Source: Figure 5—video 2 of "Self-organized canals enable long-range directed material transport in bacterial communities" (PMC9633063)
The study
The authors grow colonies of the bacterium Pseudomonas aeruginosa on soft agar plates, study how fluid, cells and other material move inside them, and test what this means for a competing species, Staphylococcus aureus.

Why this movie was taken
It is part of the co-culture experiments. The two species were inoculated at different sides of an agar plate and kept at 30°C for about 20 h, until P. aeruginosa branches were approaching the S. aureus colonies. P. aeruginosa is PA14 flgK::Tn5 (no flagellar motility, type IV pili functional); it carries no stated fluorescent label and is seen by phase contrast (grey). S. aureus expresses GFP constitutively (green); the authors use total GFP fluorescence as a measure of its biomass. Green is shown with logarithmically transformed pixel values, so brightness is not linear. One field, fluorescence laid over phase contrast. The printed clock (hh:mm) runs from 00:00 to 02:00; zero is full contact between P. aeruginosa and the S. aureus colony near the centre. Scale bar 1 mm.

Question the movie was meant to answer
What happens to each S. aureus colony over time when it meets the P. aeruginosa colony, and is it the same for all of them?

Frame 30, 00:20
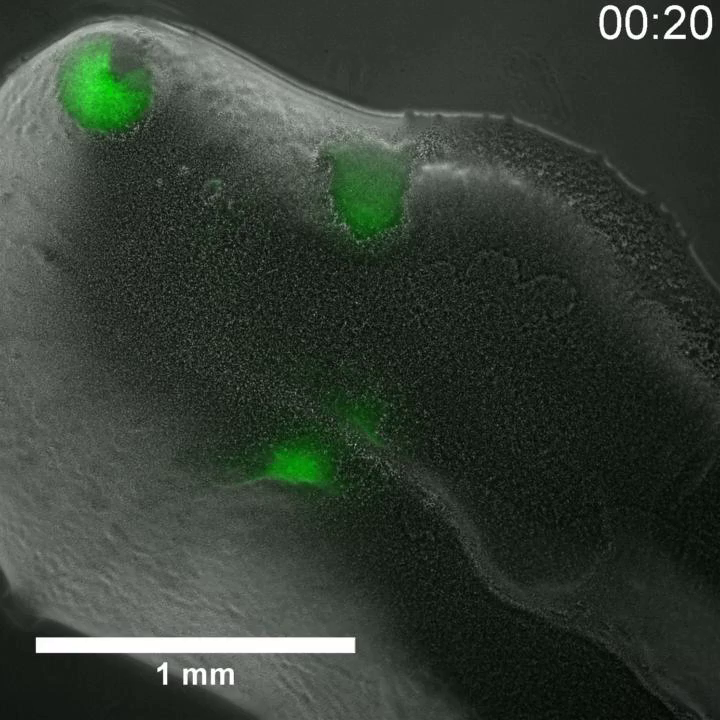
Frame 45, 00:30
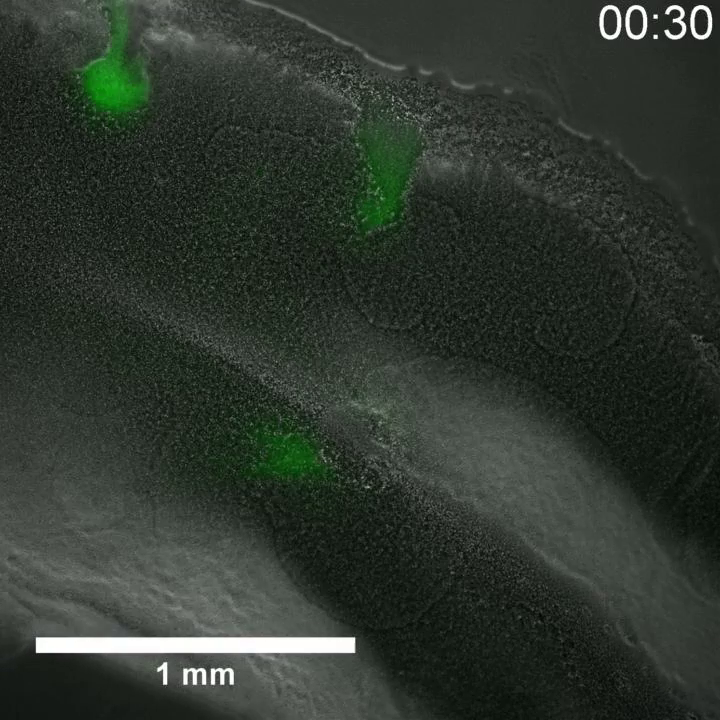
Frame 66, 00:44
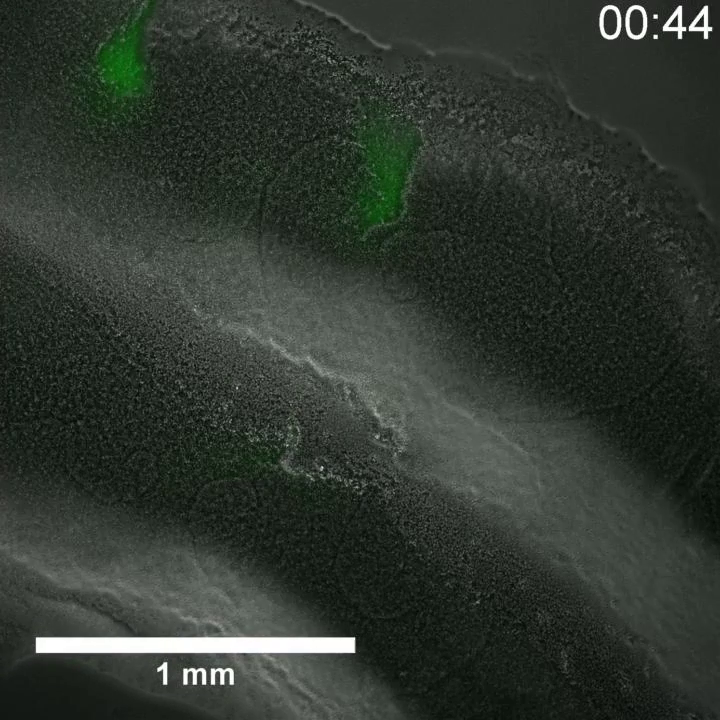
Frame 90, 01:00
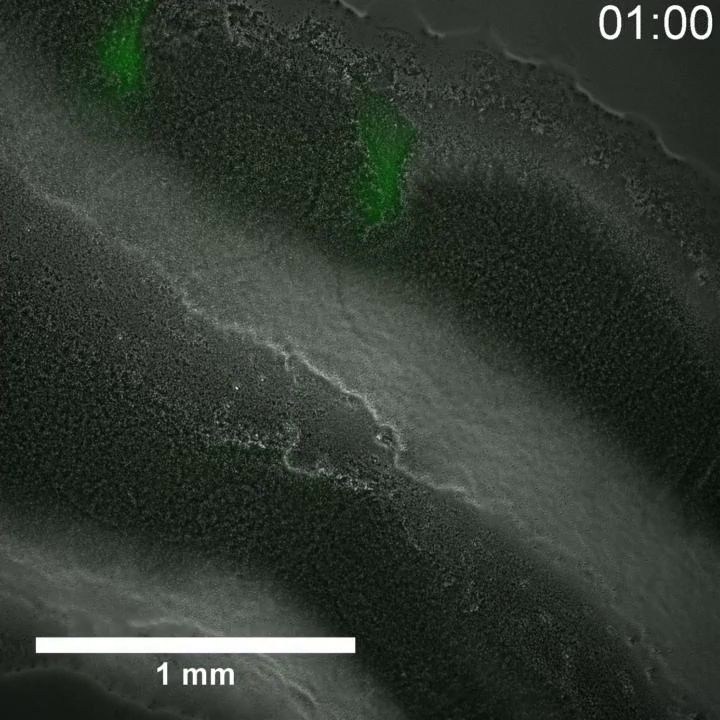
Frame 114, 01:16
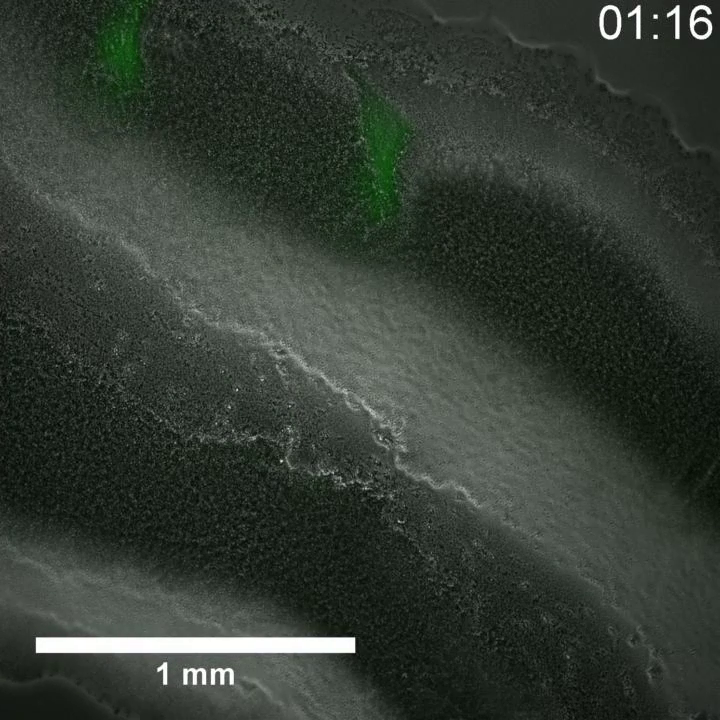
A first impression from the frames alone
A colony's fate tracks its position relative to the long internal lane that opens in the P. aeruginosa branch. Seen: the two fragments of the first colony lie on either side of a smooth ridge at 00:24-00:26. A flecked lane with scalloped margins later opens along that line, and the first colony's GFP is nearly gone by 00:44. The second and third colonies lie outward of the lane, across the pale strip, and remain as remnants at 02:00. Inference: the lane, or the flow that forms it, may concentrate shear and secreted products, so a colony's fate would depend on internal colony anatomy more than on contact. Only three colonies were followed, contact times differ, and flow is unresolved.

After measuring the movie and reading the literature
Colony in the canal vanishes; flank colonies persist
In one filmed field, the single S. aureus colony lying in the path of an internal P. aeruginosa canal lost all visible signal in about 45 minutes while the two colonies off the canal left remnants for two hours, which is the result the source paper already reports.

First, what cannot be shown: flow at the S. aureus colonies is not resolved at 2-min sampling, and only one colony lies on the lane. The cause of its loss is therefore untested here.

What is seen is clear. One P. aeruginosa branch overruns three S. aureus colonies. C1 lies where an internal ridge and dark lobes already point at time zero. It is split either side of the ridge and its displayed GFP falls to 47 % at 20 min, 21 % at 30 min and zero by 46 min. The two outward colonies are stretched and dimmed but visible at two hours. So 1 of 1 lane colony vanished and 2 of 2 off-lane colonies persisted.

Contact time does not explain this. Aligned to own engulfment, 5 % of C1 is left after 36 min, against 38 % of C2 and 26 % of C3, the last cut by the frame edge. However, for the first 20 min C1 loses signal more slowly than either flank colony. The lane site is marked by loss that does not stop, not by a faster start.

The first reader's timing needs correcting. The ridge precedes the loss, but the scalloped lane is seen at C1 only from about 28-32 min, when most GFP has gone, and it appears there before spreading. The same ridge-to-lane sequence occurs without S. aureus, and a comparable band moves in a real-time movie, so the lane is canal anatomy.

The main point is the paper's own. Its caption, text and Fig. 5D-E name C1 as irrigated and C2 as non-irrigated and show the same crossing of curves. Fig. 5E reads nearer 0.53 than 0.40 for non-irrigated colonies at 60 min, by eye.

A small residue is not discussed in the passages I read. C1's signal shifts about 0.25 mm and a faint plume travels from beside it to the frame edge, absent from grey-matched control areas. Because biomass was scored in the original footprint, moved material counts as lost. But the plume holds at most 3.9 % of C1's starting display signal, an off-lane colony has a haze of up to 8.0 % of its own, and the plume's speed, about 1-2.5 um/s, is close to the colony edge's. Removal is a side contribution on this evidence, with log display limiting any budget. Physical disruption of S. aureus by P. aeruginosa is already described in microcolonies. Lane position, tip encounter and flow cannot be separated with three colonies. Interest is low because the headline is already published.

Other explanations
1. Killing by vesicle/micelle cargo carried by the canal (authors' suggestion). For: measured vesicle transport and known anti-staphylococcal products in the paper. Against: no viability or label here. About 45 % as the dominant part of C1's loss.
2. Mechanical break-up and wash-out. For: splitting, centroid shift, plume. Against: plume holds at most 3.9 % of C1's starting display signal; C2 off the lane also has a haze, up to 8.0 %; C1 goes to zero in a wide region too; plume speed of about 1-2.5 um/s is near that of the colony edge (about 1.3 um/s, 217 to 118 px in 10-14 min) and far below the 200-450 um/s given for canals, so it may be ordinary expansion. Log display and small field prevent a mass balance. About 20 % as dominant.
3. Earlier or longer contact of C1: own-contact alignment keeps the end difference. Under 10 %.
4. Encounter geometry, C1 met by the branch tip and C2/C3 lodged near the thin outer rim. Colony-specific resistance or size is also open. Not separable from lane position with three colonies. About 25 %.
5. Display artefact: under 5 % for the difference, since all colonies share each frame; C1's zero may mean below the display floor.
6. C1's break-up opened the lane locally. For: scalloped margins first and strongest at its footprint. Against: ridge pre-exists and lanes form without S. aureus. About 30 % as a contribution.

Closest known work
Nearest: PMC9633063 (opened), same movie, same conclusion. Left over: only small descriptive details (C1 splitting and shifting, a faint plume, scalloped margins first seen at C1), each n=1. PMC9629828 (opened, eLife Insight): repeats that S. aureus died at canals and survived away from them. PMC11389416 (opened, passages): P. aeruginosa invades and disrupts S. aureus microcolonies by type IV pili, disruption independent of the tested antimicrobials; no canals. PMC10540625 (opened, passages): S. aureus repels P. aeruginosa swarms through surfactant flow; a different outcome in swarms. PMC4909806 (opened, passages): rhamnolipid with caprylic acid under flow disrupts S. aureus biofilms; different system. PMC9849799 (search abstract only, not opened): S. aureus carried by motile P. aeruginosa; cell transport, not canals.

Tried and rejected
Motion from 2-min texture correlation: uninformative at C1. Kymographs across the lane: no clean opening time. Edge strength along the margin: confounded by colony debris before 30 min. Log inversion: parameters unknown, used as sensitivity only. Plume as grey-level artefact or moving dark front: rejected. Plume as the main fate of C1: not supported, at most 3.9 %, and an off-lane haze is larger. Late broad green rise from 80 min also occurs where no S. aureus was, so late wide-region values are unreliable. Saturation: 58 green pixels at 16 min, none in green areas from 20 min.

